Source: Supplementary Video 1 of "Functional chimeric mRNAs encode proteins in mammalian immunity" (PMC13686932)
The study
The authors look for RNAs that join sequences from two different genes in macrophages. They focus on one that joins Gsdmd (gasdermin D, a pore-forming protein) and Tmem106a, and test whether it makes a protein and whether it matters when the NLRP3 inflammasome is activated.

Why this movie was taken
It is the wild-type half of a pair; the other movie shows macrophages from G-T Stop mice, which carry a point mutation placing an early stop codon in the chimeric reading frame. Here, wild-type mouse bone-marrow-derived macrophages were primed with LPS, then given nigericin (5 µM, activates NLRP3) and propidium iodide at the start of recording. Single panel: bright-field in grey, propidium iodide in red. This dye is normally kept out of cells with an intact membrane and fluoresces when it binds nucleic acids. 20x objective, 37 °C. The printed clock runs from 0 to 115 minutes over 24 frames, about 5 min apart (the methods state imaging every 2.5 min for 2 h). Scale bar 25 µm.

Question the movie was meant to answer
Do wild-type macrophages take up the dye after nigericin, when and in how many cells, and does their appearance change?

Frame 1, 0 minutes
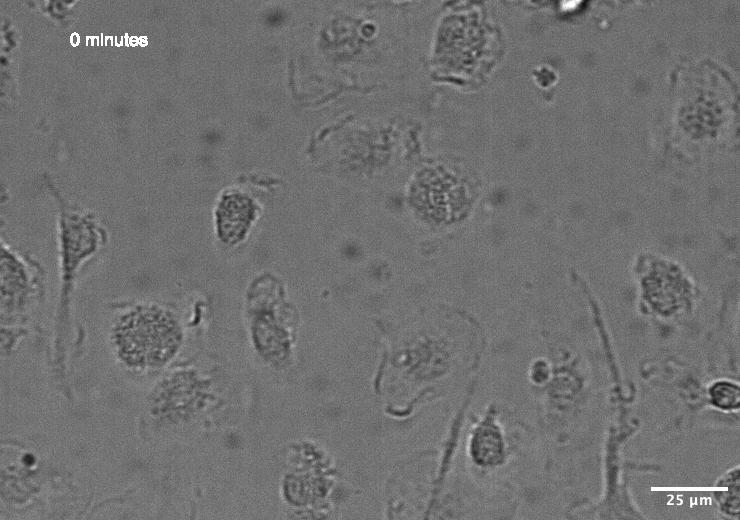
These are bone-marrow-derived macrophages that LPS has already primed: from other work, TLR4 signalling through NF-κB raises NLRP3 and pro-IL-1β, so the inflammasome is stocked but idle. Nigericin, just added, exchanges potassium for protons across membranes. The resulting potassium loss normally lets NLRP3 assemble with ASC and activate caspase-1, which cuts gasdermin D; its N-terminal fragments form plasma-membrane pores, and NINJ1 can later rupture the cell. Propidium iodide tests that membrane barrier, since it should stain RNA and DNA only once it can get in. These wild-type cells keep the Gsdmd–Tmem106a reading frame intact, so they set the baseline for the G-T Stop cells; this movie alone cannot say what the chimera does.

At time zero the barrier is holding: none of the roughly twenty macrophages shows propidium iodide signal. Most are attached and vary in shape as such cultures do. Some spread a thin lamella with dark, ruffle-like folds at its edge, a few extend long, slender processes, and others are compact and densely granular, probably with vesicles and other organelles. A few small, rounded, refractile bodies may be poorly attached cells or debris, but they too exclude the dye, so rounding alone does not yet mean lysis.

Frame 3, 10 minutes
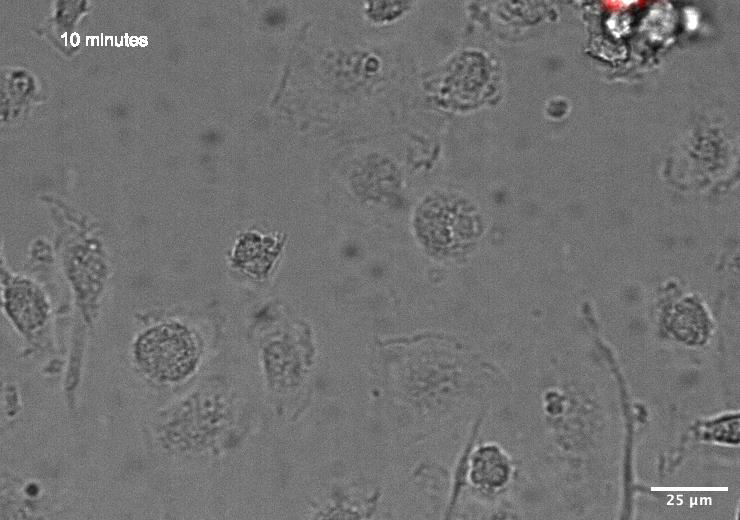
The attached macrophages still hold their membrane barrier ten minutes after nigericin: they exclude propidium iodide and keep remodelling their edges, which takes ATP and a working actin cortex. The broadly spread cell loses the curled ruffle on one side of its lamella and shows a new folded margin on the other. One granular cell pushes out a ruffled lobe by five minutes and has largely withdrawn it by ten, and a tapered cell beside a slender process rounds up without staining. Potassium efflux and NLRP3 assembly are probably under way, but neither is visible here, and in other studies dye entry usually lags nigericin by tens of minutes.

The only dye signal is in a refractile clump at the field edge, stained by five minutes. The whole field has shifted by about 8 µm, bringing more of this clump into view, so its stained members are probably cells that were already dead, not an early response. Unstained members at its margin change outline and put out ragged edges, so the clump probably mixes living cells with corpses. Time-zero exclusion therefore applies only to the cells then in view.

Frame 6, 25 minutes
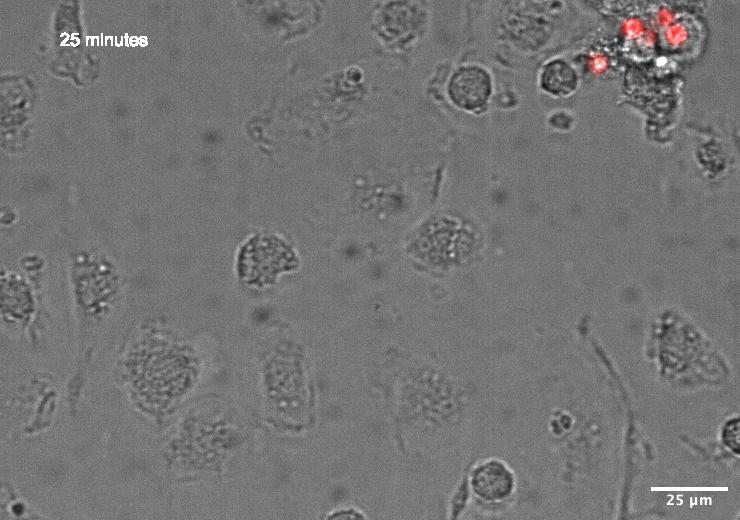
The attached macrophages still hold their barrier at 25 minutes: none in the open field has taken up propidium iodide, so no pores or tears large enough to admit detectable dye have opened. Gasdermin D cleavage may have begun, but this readout cannot show it. Their actin cortex is still working both ways. One cell on the far side of the long process contracts to a smooth sphere by 15 minutes and is spread again by 25, and a small compact cell likewise rounds and then enlarges. Rounding here is therefore reversible and not yet pyroptotic. Others lose edge: the broad cell's folded margin fades, and a cell near the clump stays rounded among remnants of its lamella, possibly early stress or ordinary motility.

The clump slides further into view while attached cells stay put, so it is loosely adherent. Its signal resolves into several compact, roughly nucleus-sized spots, consistent with dye on nuclear DNA. The outlying spot could be newly stained or carried in, while a round neighbour remains unstained.

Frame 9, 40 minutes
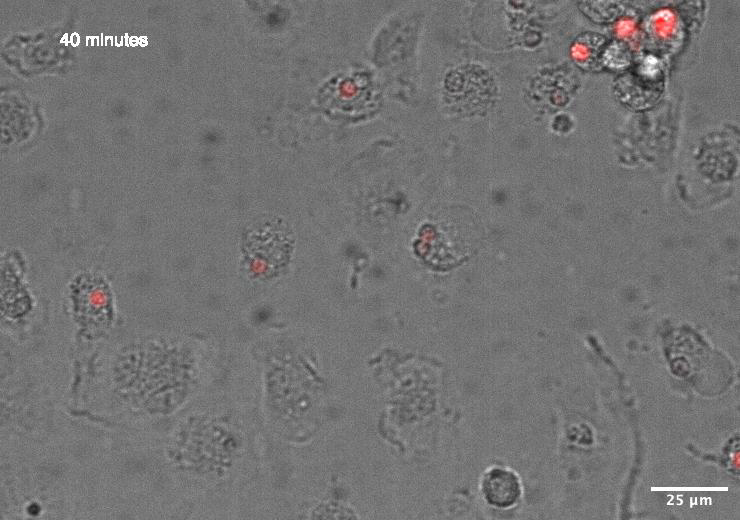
The macrophages are now losing their membrane barrier, one by one rather than together. Around 30 minutes one attached cell takes up faint propidium iodide that strengthens over ten minutes, as does a cell with slender processes at the field edge. Another follows by 35, and by 40 at least six outside the clump are stained. The compact spots fit dye reaching nuclear nucleic acid. This timing fits gasdermin D pores, which can pass the dye, though it cannot distinguish them from later NINJ1-mediated rupture.

Shape changes too: three cells raise a smooth, clear balloon, probably membrane pushed off the cortex by water following ions. One belongs to a stained cell with two nucleus-like spots. One at the field edge is already ballooned at 35 minutes, beside a sharp, unstained nucleus-like body, and has at most a trace of dye at 40. The third is on the cell across the long process that had rounded and respread by 25 minutes: its nucleus-like body becomes distinct at 35 without dye and carries no more than a trace at 40. The cell that had rounded among its lamella remnants flattens and shows a similar body, essentially unstained, so structural change can precede detectable entry.

Several broadly spread cells still exclude dye and reshape their folded margins, so the response is uneven.

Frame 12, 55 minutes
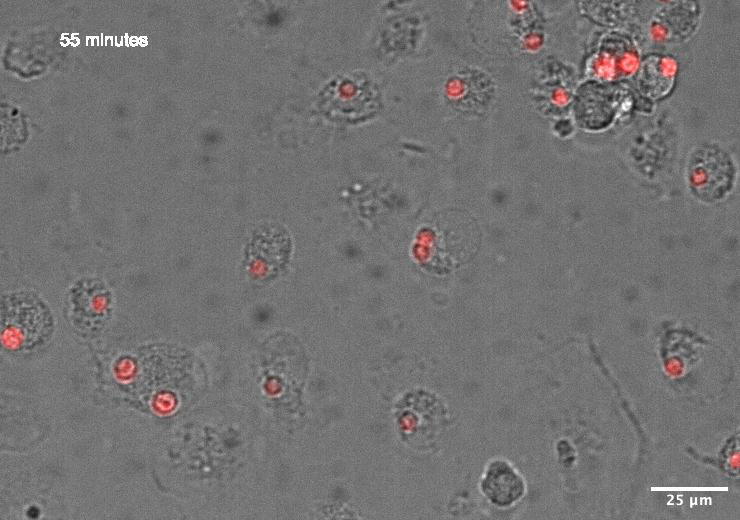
The wave of membrane failure now reaches most of the open field: about eight more attached cells take up propidium iodide, bringing the total outside the clump to roughly fourteen. Three more, including the ballooned cell across the long process, are clearly stained by 45 minutes, two edge cells by 50, and the rest by 55.

The sequence seen at 40 minutes repeats. The granular cell that had pushed out a ruffled lobe early on, now spread, loses its folded margin and by 45 shows two sharply outlined, nucleus-like bodies, which stain faintly by 50 and strongly by 55, so it is probably binucleate or two overlapping cells. Two neighbours, one of them the broadly spread cell, likewise show such a body five to ten minutes before dye. Ion and water fluxes may round the nucleus and thin the cytoplasm before enough dye enters, though detection lag could contribute.

The balloon across the long process widens from about 12 to nearly 20 µm as that nucleus stains; its outline turns fainter but does not collapse. This fits continued swelling with diluting or leaking contents, although nothing here reports cytosol. Stained cells keep granular outlines but largely stop moving: permeabilised, not fragmented. A few spread cells still exclude dye and reshape.

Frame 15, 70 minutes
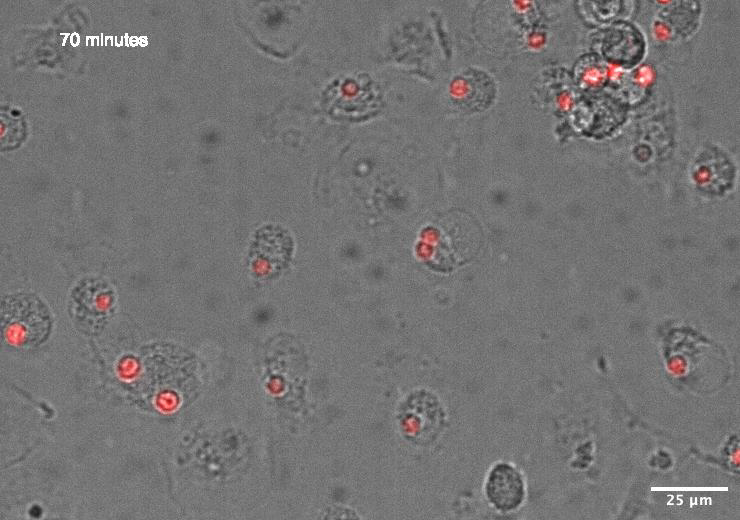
Membrane failure has slowed sharply: only two more attached macrophages take up propidium iodide in these 15 minutes, bringing the total outside the clump to about sixteen. One at the field edge stains by 65 minutes. The other, beside the clump, shows small blebs and a sharp round nucleus-like body at 65, then faint dye by 70, again placing structural change before detectable entry.

Several spread cells still exclude dye and move their ruffles, so they keep an intact barrier and a working cortex. They may have assembled fewer inflammasomes or repaired early pores, but this readout cannot tell.

The stained cells barely change. Their nuclei, granular remains and pale balloons persist, so loss of the barrier has not dispersed the corpses.

A large unstained cell in the clump elongates and rounds again while stained nuclei shift around it, which adds to the case for living members there. A bright, rounded body lies in or over it at 60 and 65 minutes. It may be pulling on corpses, though engulfment cannot be established.

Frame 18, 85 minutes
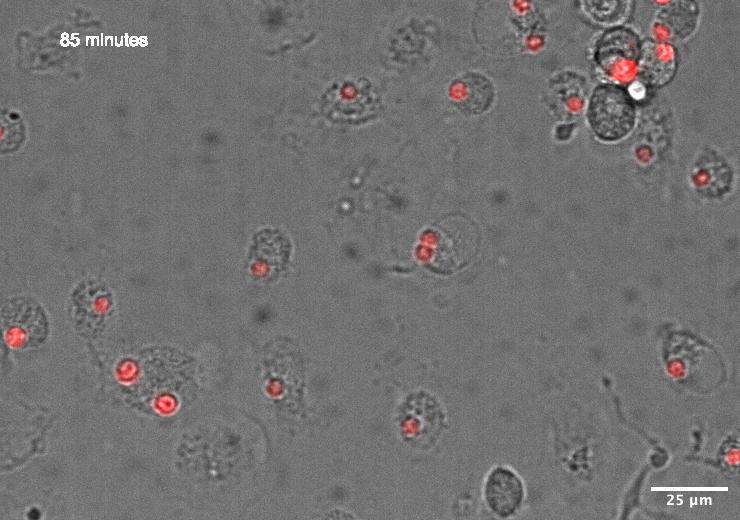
Membrane failure has effectively paused. No further macrophage in the open field takes up propidium iodide, so the count outside the clump stays at about sixteen. The cell beside the clump that stained faintly at 70 minutes brightens by 75 and then holds, as expected if dye enters quickly once the barrier opens and then nears equilibrium with nucleic acid. The other corpses keep their nuclei, granular remains and balloons.

The unstained spread cells remain active: one below the binucleate-looking corpse broadens its thin lamella on one side, another loses its ruffle, and a slender cell extends and thickens its processes. Such remodelling needs ATP and working actin, so these cells probably stayed below the threshold for lethal pore formation, though they could still fail later.

In the clump, the large unstained cell moves, then rounds smoothly by 80 minutes, while stained nuclei regroup beside its neighbours. This strengthens the case for living cells moving corpses, but overlap still prevents calling it engulfment.

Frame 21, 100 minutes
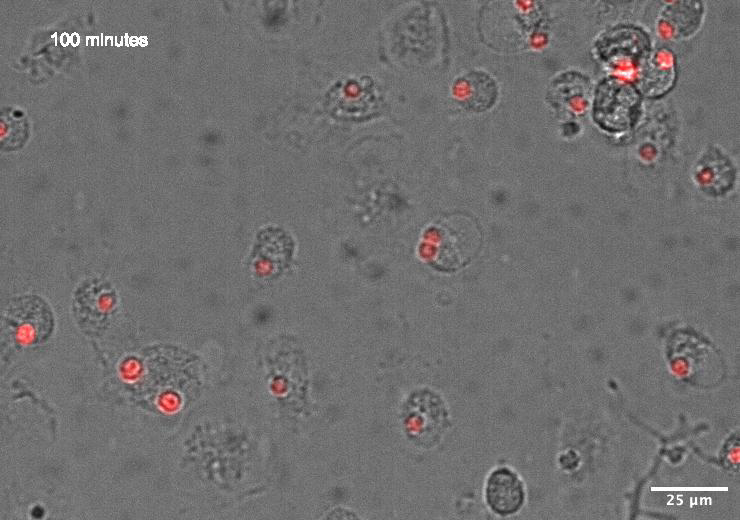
The population has settled into two stable fates: no further macrophage in the open field takes up propidium iodide, so the count outside the clump stays at about sixteen, and the stained corpses keep their nuclei, granular remains and balloons. Thirty minutes without a new failure suggests the survivors are not just slower. They probably never assembled a lethal inflammasome, or they remove pores by ESCRT-linked repair, known from other work (PMC12501301) but not visible here.

The survivors are vigorous. The central spread cell's ruffle fades at its lower margin and reappears on the opposite side by 95 minutes, the cell at the upper edge widens into a clear lamella, and the slender cell sprouts short branches. One granular survivor keeps the compact body that has sat on or beside it since the start of recording. It is still unstained, so it is more likely an attached particle or small cell than a nucleus like those that preceded dye.

In the clump, the large unstained cell becomes coarsely textured inside from 90 minutes, just as a small refractile body beside it disappears. Uptake is possible, though the body could have drifted off or been covered, and a bright body already lay in or over this cell at 60 to 65 minutes.

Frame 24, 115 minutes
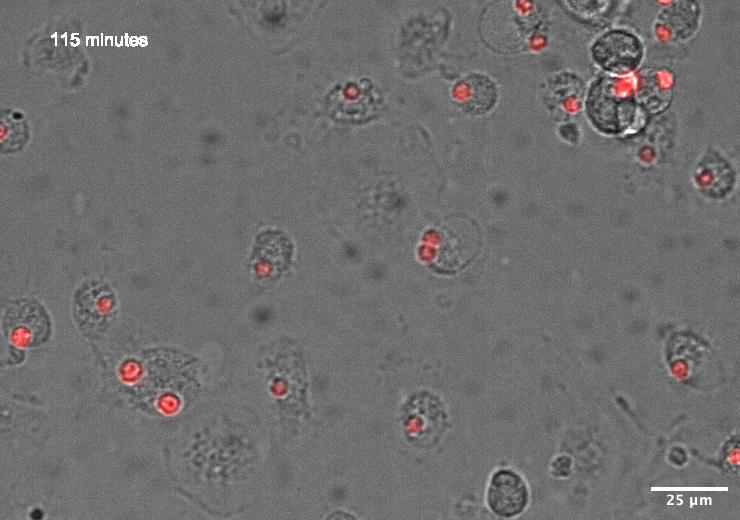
The split outcome holds to the end: no further open-field macrophage takes up propidium iodide, so about sixteen, roughly two-thirds of those visible, have lost their barrier, nearly all between 30 and 70 minutes. Most corpses still hold their shape, so membrane failure has not meant disintegration.

Survivors keep rebuilding their actin edges. The central cell sweeps out a broad, arched lamella margin by 110 minutes that fades by 115, and the cell below the binucleate-looking corpse spreads widely. The slender cell loses most of its branches without staining, through retraction or thinning. The tapered cell that rounded up by 10 minutes ends compact and unstained, so rounding did not commit it to lysis within this recording. The compact body beside the granular survivor changes shape and stays unstained, which again fits an attached particle or small cell.

In the clump, the large unstained cell shows a bright, rounded inclusion from 105 minutes and a partition by 115. A large vacuole or engulfed material would fit, but so would an overlapping neighbour, and similar bright bodies have come and gone here before. Stained nuclei beside it separate and regroup, probably pulled by living cells.

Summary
LPS-primed macrophages carry a stocked but idle inflammasome. From other work, nigericin-driven potassium loss lets NLRP3 activate caspase-1, gasdermin D pores open, and NINJ1 can rupture the cell; none of these proteins is visible here. For the first 25 minutes the attached macrophages keep propidium iodide out and still ruffle, contract and respread, so membrane and cortex both work. The stained nuclei in the clump appear by 5 minutes, probably from cells already dead, beside unstained cells that keep moving. From about 30 minutes, attached cells lose their barrier one by one: at least six by 40 minutes, about fourteen by 55 and about sixteen by 70. Three raise large clear balloons that outlast dye entry, and in several a sharp nucleus-like body appears before dye. Stained cells then stop moving but mostly keep their outlines. No further open-field cell stains from 70 to 115 minutes, while survivors keep moving their actin edges. The population thus ends split between permeabilised corpses and active, dye-excluding cells.

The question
Yes: wild-type macrophages take up the dye, almost all between 30 and 70 minutes, and about sixteen outside the clump are stained at the end, roughly two-thirds of those visible. Their appearance changes: lamellae and ruffles disappear, nuclei become distinct, some cells balloon, and motion stops. The movie answers this clearly for timing and appearance but only partly for the fraction, because the field shifts early, some cells lie at its edge, and the clump cannot be counted. The 25, 55 and 85 minute frames show the barrier intact, failing and stabilised; 115 confirms the plateau. In the G-T Stop partner movie, uptake is later and rarer: clear nuclear staining starts at 45 minutes, with about five stained spots at 60 and ten at 115 among some twenty-five to thirty cells. That fits the chimera promoting membrane failure, but one field of each genotype cannot establish it, and gasdermin D dependence still needs inhibitor or knockout controls.

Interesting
1. Nuclei become sharply outlined 5 to 10 minutes before dye in several cells, and at least one G-T Stop cell shows the same order. Ion and water flux may alter nucleus and cytoplasm before dye-sized pores accumulate. The order is fairly secure; the cause is a guess, and detection lag could contribute because the dye signal is shown with its background cut to zero. Test with a live nuclear label, a calcium or potassium sensor and faster imaging, with and without Gsdmd.

2. About a third of the cells still exclude dye at 115 minutes, many still ruffling. They may lack a lethal inflammasome or repair their pores, as nigericin-treated THP-1 cells can after washout (PMC12501301). Survival to the end is clear; the mechanism is unknown. Test with ASC-speck and caspase-1 reporters, ESCRT-III inhibition and longer recording.

3. Corpses keep their shape, and three large balloons, present by 35 to 40 minutes, are still outlined at 115, two of them beside pairs of stained nuclei. Pores may have opened without full rupture, as NINJ1 loss or glycine leaves nigericin-treated macrophages ballooned (PMC9754625). Persistence is clear; incomplete rupture is speculative. Test with LDH release, large fluorescent dextrans, and Ninj1 loss or glycine.

